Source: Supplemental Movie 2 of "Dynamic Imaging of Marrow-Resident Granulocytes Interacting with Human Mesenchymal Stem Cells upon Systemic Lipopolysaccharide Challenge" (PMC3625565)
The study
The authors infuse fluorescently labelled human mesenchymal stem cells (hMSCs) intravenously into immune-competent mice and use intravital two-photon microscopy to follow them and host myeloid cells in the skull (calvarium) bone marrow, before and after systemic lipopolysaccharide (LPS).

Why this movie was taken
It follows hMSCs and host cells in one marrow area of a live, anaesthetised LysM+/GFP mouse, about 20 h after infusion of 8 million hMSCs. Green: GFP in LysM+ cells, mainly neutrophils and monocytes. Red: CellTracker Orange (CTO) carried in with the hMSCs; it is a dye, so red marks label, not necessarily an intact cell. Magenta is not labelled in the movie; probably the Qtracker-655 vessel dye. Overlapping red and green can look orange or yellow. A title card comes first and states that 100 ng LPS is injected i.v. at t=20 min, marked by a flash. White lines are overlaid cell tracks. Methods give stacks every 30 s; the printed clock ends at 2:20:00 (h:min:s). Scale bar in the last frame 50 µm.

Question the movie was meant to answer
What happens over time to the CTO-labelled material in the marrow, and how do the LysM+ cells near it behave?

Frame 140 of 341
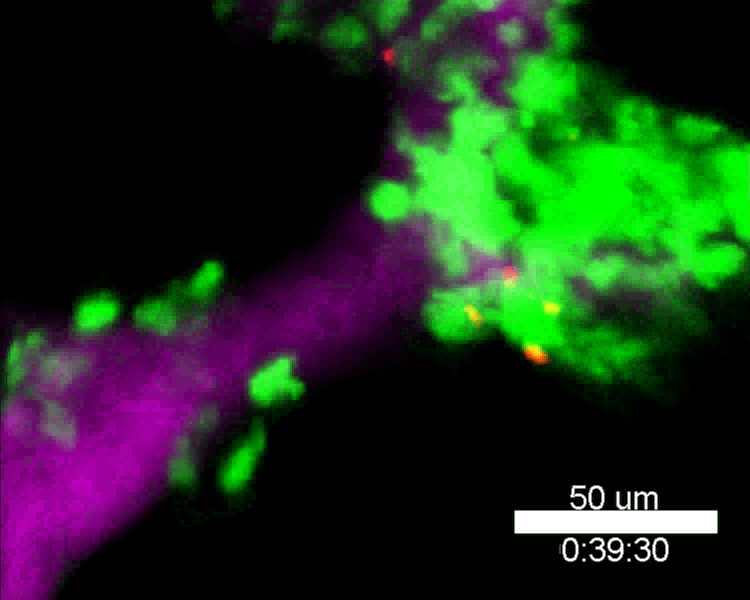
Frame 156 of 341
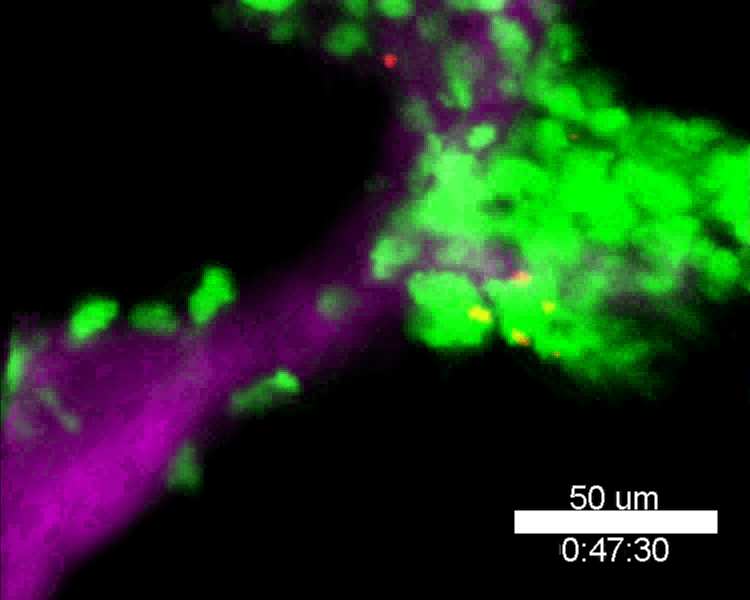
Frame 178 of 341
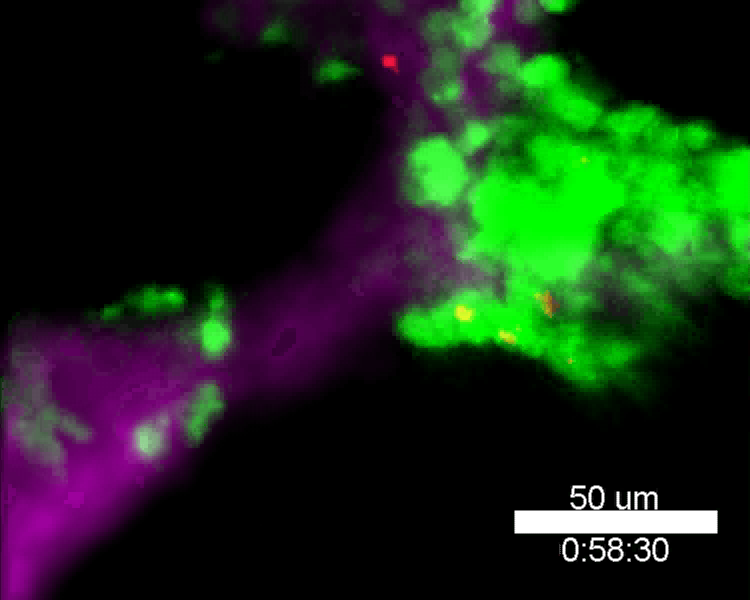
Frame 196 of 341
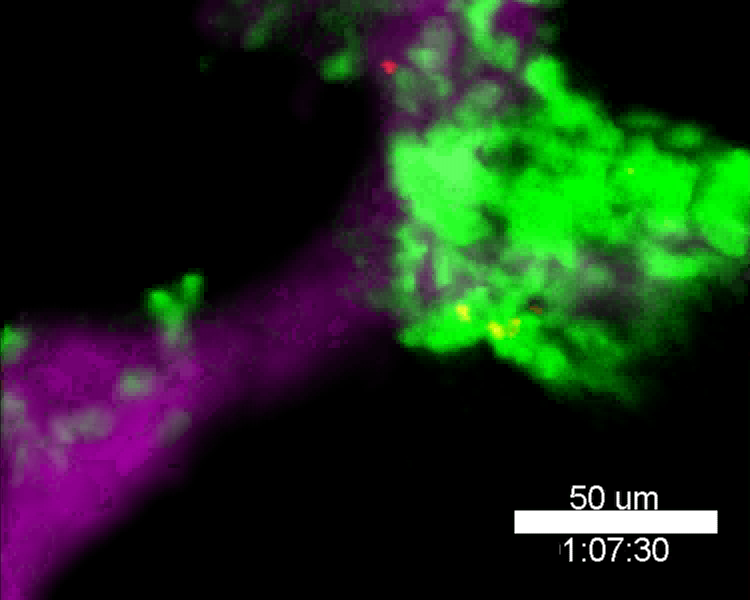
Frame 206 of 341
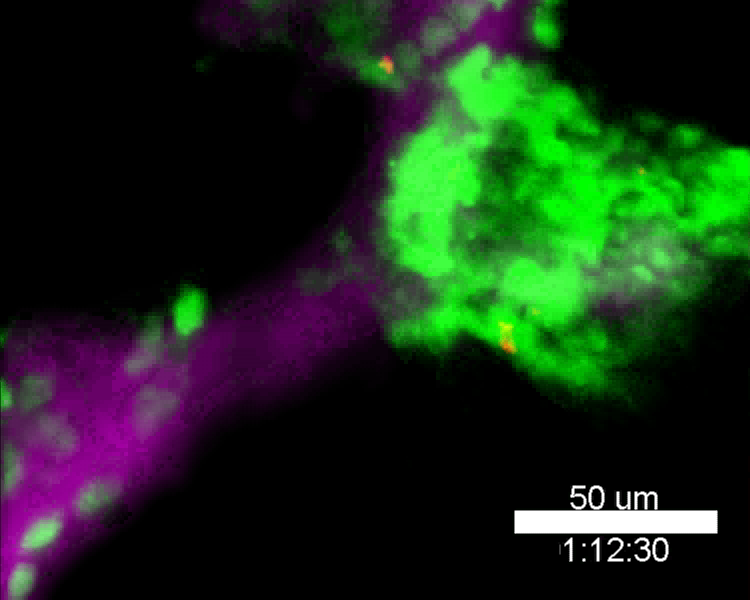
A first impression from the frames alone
Biphasic response: early displacement and inward creep, then outward streaming and emptying of the pocket. Seen: LysM+ cells at the mouth of the narrow arm keep their places for 20 min at baseline. Some leave from about 0:33, and one over the lumen creeps toward the pocket around 0:43-0:48. Only from about 1:10 does the nearly empty arm fill with LysM+ cells, which then move outward at up to about 30 µm/min while pocket GFP falls to about half by 1:37. Known: systemic LPS mobilises marrow neutrophils through chemokine and G-CSF signalling that takes tens of minutes or longer. Inference: an early local adhesion or shape change may precede a later release programme, and the reversal of direction could mark the handover. The early phase rests on few cells and could be spontaneous traffic.

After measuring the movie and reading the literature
Marrow white cells stream out after LPS
About 50 minutes after a bacterial toxin was injected, white cells in one mouse's skull marrow moved outward along a small vessel while their marrow pocket thinned, but the earlier "inward" phase was mainly one crawling cell, and the early departures were no clearer than turnover seen before the toxin elsewhere in the same mouse.

In one anaesthetised mouse, LysM-GFP cells fill a marrow pocket that opens through a narrow vessel arm. The first reader proposed a two-phase answer to LPS: early displacement with inward creep, then outward streaming and emptying. There is no vehicle movie, second mouse, depth-resolved track or flow measurement, so cause and mechanism are untested. The early phase also failed the control I could run.

The late phase is in the pixels. Between 69 and 90 min (49-70 min after LPS), 34 of 42 successive frame pairs show outward movement in the arm, against 16 of 40 before LPS; a shorter segment gives 32 of 42 against 14 of 40. The displacement is about 20-30 µm/min. These are frame pairs, not counted cells. Outward bias is weak at 90-112 min and after that depends on the segment chosen. Pocket green falls 41% by 97 min and 58% by the end, gradually, with bright cells and vessel dye still visible. Bleaching or one focus jump is unlikely; movement in depth is not excluded.

The early phase is weak. Five of five edge patches held during the short baseline. Three of five then mostly emptied by about 40-60 min, but two sites kept a green cell within 10 µm until about 65-75 min. In Movie 1, another area of the same mouse, stable patches were lost before LPS too: 3 of 10, 3 of 9 and 2 of 8 after 20-30 min, and 7 of 10 and 4 of 9 after 30-40 min. The inward creep is one main cell, which first slipped outward and then moved inward at about 3 µm/min from 34 to 44 min, with a dimmer companion later. Small excursions also occur at baseline. A population reversing its direction is not shown.

Movie 1 repeats the late rise in motion, but its green area dips and recovers, and it has no visible vessel.

The paper reports motility onset near 30 min, swarming near 50 min and one debris-carrying cell leaving through this arm. All four figures were opened; none plots movement along the arm or the pocket loss. Release of marrow neutrophils after mobilising signals is known from intravital studies summarised in PMC7683517. The speed here exceeds the value quoted there, so flow may contribute; that is inference.

Conclusion: one LPS example of known marrow release. What remains new is only signed outward movement along one vessel. A vehicle-injected movie with three-dimensional tracks would test the rest.

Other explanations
(a) Early events are spontaneous traffic (about 85%). FOR: one main creeping cell which first moved the other way; baseline excursions; pre-LPS core losses in Movie 1 of 3/10, 3/9, 2/8 at 20-30 min and 7/10, 4/9 at 30-40 min; selected occupied patches can only empty. AGAINST: 5 of 5 patches held in the 20 min baseline of Movie 2; Movie 1 lost 7 of 8 cores defined at 20-40 min after LPS, a late increase that fits the general activation, not an early phase.
(b) Blood flow contributes to the streaming (about 40%). FOR: 20-30 µm/min exceeds the up to 5 µm/min quoted for G-CSF-activated marrow neutrophils. AGAINST: cells pause and elongate. Flow was not measured.
(c) Cells redistribute in depth or to swarms rather than leave (about 25%). FOR: Movie 1 dips and recovers; the paper reports swarming. AGAINST: outward movement along the arm is seen.
(d) Bleaching, focus or display as main cause of pocket loss (under 10%). FOR: saturation, drift, a relatively steep fall at 92-98 min. AGAINST: gradual, brightest green pixels stay at 250-255, magenta does not fall with it.
(e) Aliasing at 30 s gives a false direction (about 10%). FOR: displacement is near cell spacing. AGAINST: same sign in two windows and two segment lengths.

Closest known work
Nearest opened: PMC7683517 (De Filippo and Rankin 2020 review, passages opened): it summarises intravital work in which G-CSF raised marrow neutrophil motility (up to 5 µm/min) and caused egress into blood, and AMD3100 raised motility in calvarium within 30 min. Same: quiet baseline, delayed activation, egress. Left as new: only an LPS example with signed movement along one vessel in one mouse. PMC8202015 (passages opened): skull marrow imaging of neutrophil mobilisation after CXCL1 or AMD3100 in Gαi2 mutants; different stimulus and question. PMC3625565 (source, opened): same movie, motility and one leaving phagocyte. PMC6767022 (abstract only): CXCR4 retention and release review. Köhler 2011 was not opened: the id I tried is not in the open collection. Early neutropenia then neutrophilia after endotoxin is recalled, and the search did not return it.

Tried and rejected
My first version said five of five residents clear before release; withdrawn after the 10 µm tolerance test (two sites occupied to about 65-75 min) and the matched pre-LPS survival test in Movie 1. Outward movement after 112 min is also withdrawn: it depends on segment length and the overlaid track. Edge template drift failed late; the red dot was used. Whole-field persistence shows no sharp early step in either movie. A focus jump near frame 252 was rejected as main cause. Per-cell counting through the arm was not possible with confidence at 30 s in a projection.

